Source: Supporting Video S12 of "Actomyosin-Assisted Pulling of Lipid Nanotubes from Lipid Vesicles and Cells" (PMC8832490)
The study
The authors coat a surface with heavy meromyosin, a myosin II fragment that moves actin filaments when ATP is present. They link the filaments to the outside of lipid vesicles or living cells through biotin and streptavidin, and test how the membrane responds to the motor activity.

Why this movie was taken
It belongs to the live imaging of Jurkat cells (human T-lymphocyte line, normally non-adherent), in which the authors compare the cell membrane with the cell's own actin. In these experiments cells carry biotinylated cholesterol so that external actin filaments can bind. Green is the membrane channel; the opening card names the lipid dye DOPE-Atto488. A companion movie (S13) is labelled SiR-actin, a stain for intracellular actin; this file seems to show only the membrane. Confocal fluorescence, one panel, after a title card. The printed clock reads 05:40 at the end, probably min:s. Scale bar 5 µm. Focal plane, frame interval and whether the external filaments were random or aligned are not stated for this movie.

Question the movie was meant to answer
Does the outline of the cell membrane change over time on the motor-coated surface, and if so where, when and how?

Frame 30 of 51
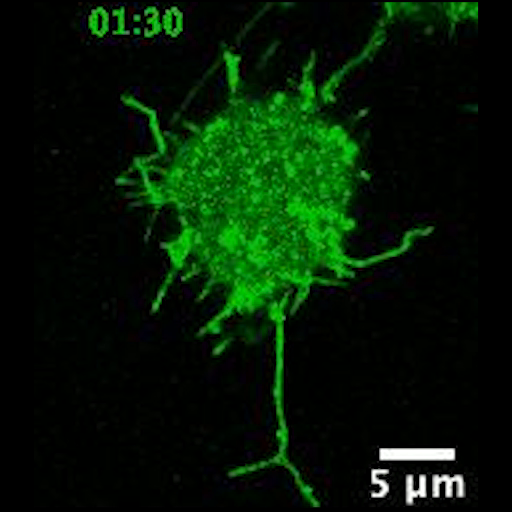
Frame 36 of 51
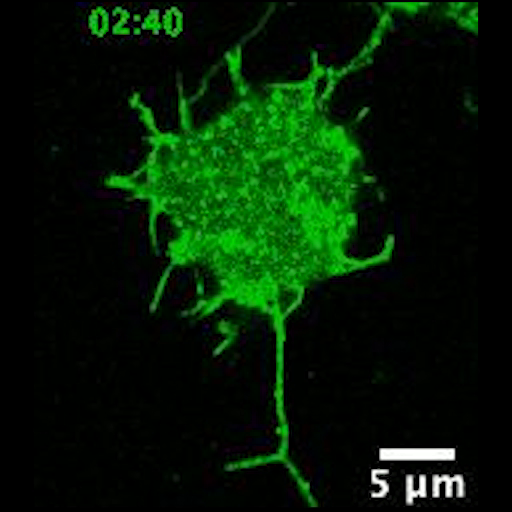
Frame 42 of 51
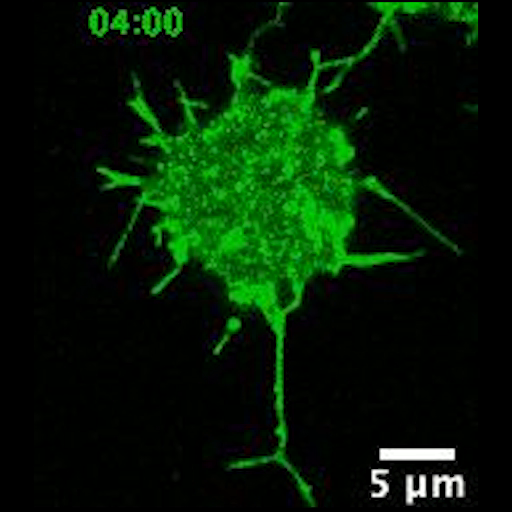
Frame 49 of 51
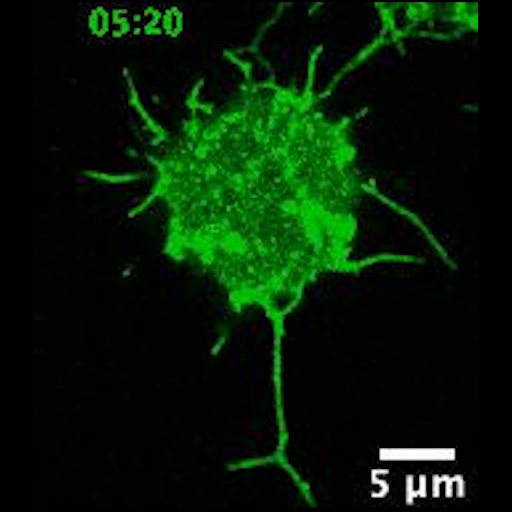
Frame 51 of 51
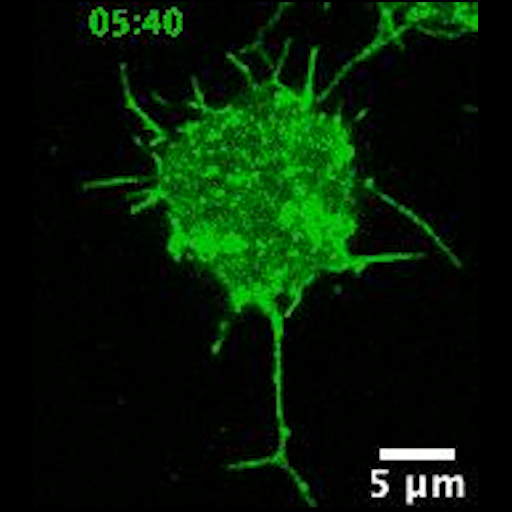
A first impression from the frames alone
Sharp elbow and break of a tube beside a moving actin rod. Frames: the tube is straight at 04:10, dim and uneven at 04:30, sharply bent with an arm of about 4 µm at 04:40, and reduced to a stump at 05:10. Earlier notes report that S13 shows a rod about 5 µm long touching the tube at 04:30, lying along the arm at 04:40 and gone by 05:00. Inference: one gliding filament or bundle may have redirected, extended and then broken the tube. A sharp elbow needs a pinning point at the corner, so two filament contacts may be involved. This would be close to direct observation of an external filament doing the pulling, which the membrane channel alone cannot give.

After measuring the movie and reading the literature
A bright actin rod meets a bending membrane tube
In one T cell, a thin membrane tube bent sharply, a bright actin rod then appeared across it and along its new side arm, and the tube broke; whether the rod caused any of this is not shown.

First, what failed. The claim that the rod caused the bend needs the rod to arrive first, and it did not: the hook is visible at 04:20 and the long rod at 04:30. A small actin spot at the 04:20 hook looked like an earlier contact, but it is ordinary for a tube, at the 92nd percentile of tube pixels. There is no separate external-actin channel, no faster film and no ATP control. Everything here is one event on one tube of one cell.

The sequence itself is real. A straight tube shortened from 5.8 to 5.1 µm between 03:40 and 04:10, hooked sideways at 04:20, and at 04:40 carried an arm of about 4 µm at about 120 degrees. At 05:00 a stump and a separate piece of membrane remained; the piece then moved about 1.2 µm.

In the actin film a 5 µm rod crosses the root of the hook at 04:30, and a 3.2 µm rod lies along the arm at 04:40. It is the strongest line off the cell in the film. Full overlap with membrane at 04:40 occurs in 0.1% of random placements, although touching at 04:30 occurs in 17%, and the event was chosen after it was noticed.

Whose actin is it? Most of the rod has no membrane over it, a gap at background separates it from the cell along its own axis, and other membrane-free streaks show that this stain also marks filaments on the glass. Against that, signal along the bent tube becomes unbroken just when the rod is present, as a bundle drawn out of the cell would give. External origin is favoured, at about 60%.

The rod may have helped to extend the arm, whose membrane signal tripled between 04:30 and 04:40, yet the arm runs 2 µm beyond the visible rod. Filaments glide 9-20 µm between frames at the published speeds, so the two rods may be different. Nothing ties the rod to the break. Other tubes bend without a visible rod: the right-hand tube here and, with no actin channel, one in S5.

The paper proposes filament-driven pulling and shows kinked and branched tubes in its figures, but I found no description of this event or of SiR-actin outside the cell. The nearest opened outside paper shows motor-pulled, protein-coated vesicle tubes breaking. What remains is one suggestive coincidence, and a caution about reading SiR-actin in tubes as purely internal. Fast imaging with the rhodamine channel would decide it.

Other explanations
(1) The cell's own actin bundle released or drawn out of the tube, 35%: for, SiR along the tube becomes continuous exactly when the rod is present, and rod direction is close to the earlier tube axis; against, a bare 5 µm rod, the gap on its own axis, no comparable bundle beforehand. (2) Two different filaments caught in single frames, 25% (overlaps with the leading view): for, gliding distance per frame, changed length and angle. (3) Dim or unlabelled filaments did the bending, 45% as source of the first bend: for, hook precedes the rod; the right-hand tube bends from 04:20 without a bright rod touching it. (4) Recoil of a tube that lost its tip contact, 35% as source of the first bend: for, shortening from 03:40; recoil-hook in S5 with no actin channel. (5) Bleed-through or misregistration, <3%: the channels differ in shape. (6) Focus change instead of a break, 10%: for, the remnant later disappears; against, the rest of the cell stays sharp.

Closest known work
Nearest opened paper: PMC8832490 (source): same assay, same proposal that external filaments pull and remodel tubes. PMC5576516 (opened in passages): kinesin pulls tubes from vesicles and endophilin-coated tubes break, including a branched tube with two breaks; bare tubes did not break on elongation. Same: motor-pulled tube breaking. Differs: vesicles, protein scaffold, moving kinesin. PMC4557341 (abstract only): KIF1A tubes wind around microtubules. PMC13578904 (abstract only): growth and retraction of internal actin in nanotubes pulled from axons; bears on rival 1. PMC12778047 (abstract only): review of friction-driven scission. Left as new: one time-resolved coincidence of a bright actin rod with the arm of a bending, breaking tube on a live cell, and SiR signal on membrane-free filaments. Searches 27, 31 and 33 found no open paper with a labelled gliding filament bending and breaking a cell tether; work outside the open collection was not reached.

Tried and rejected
Early contact through the 04:20 actin spot: withdrawn, the spot is ordinary among tube pixels (92nd percentile). Noise, bleed-through and misregistration as source of the rod: rejected. Clear separation from cell actin: not established (a check against). Contact at 04:30 alone is not significant (17% by chance). Filament speed from rod displacement: abandoned, 10 s sampling. S4 could not be opened.

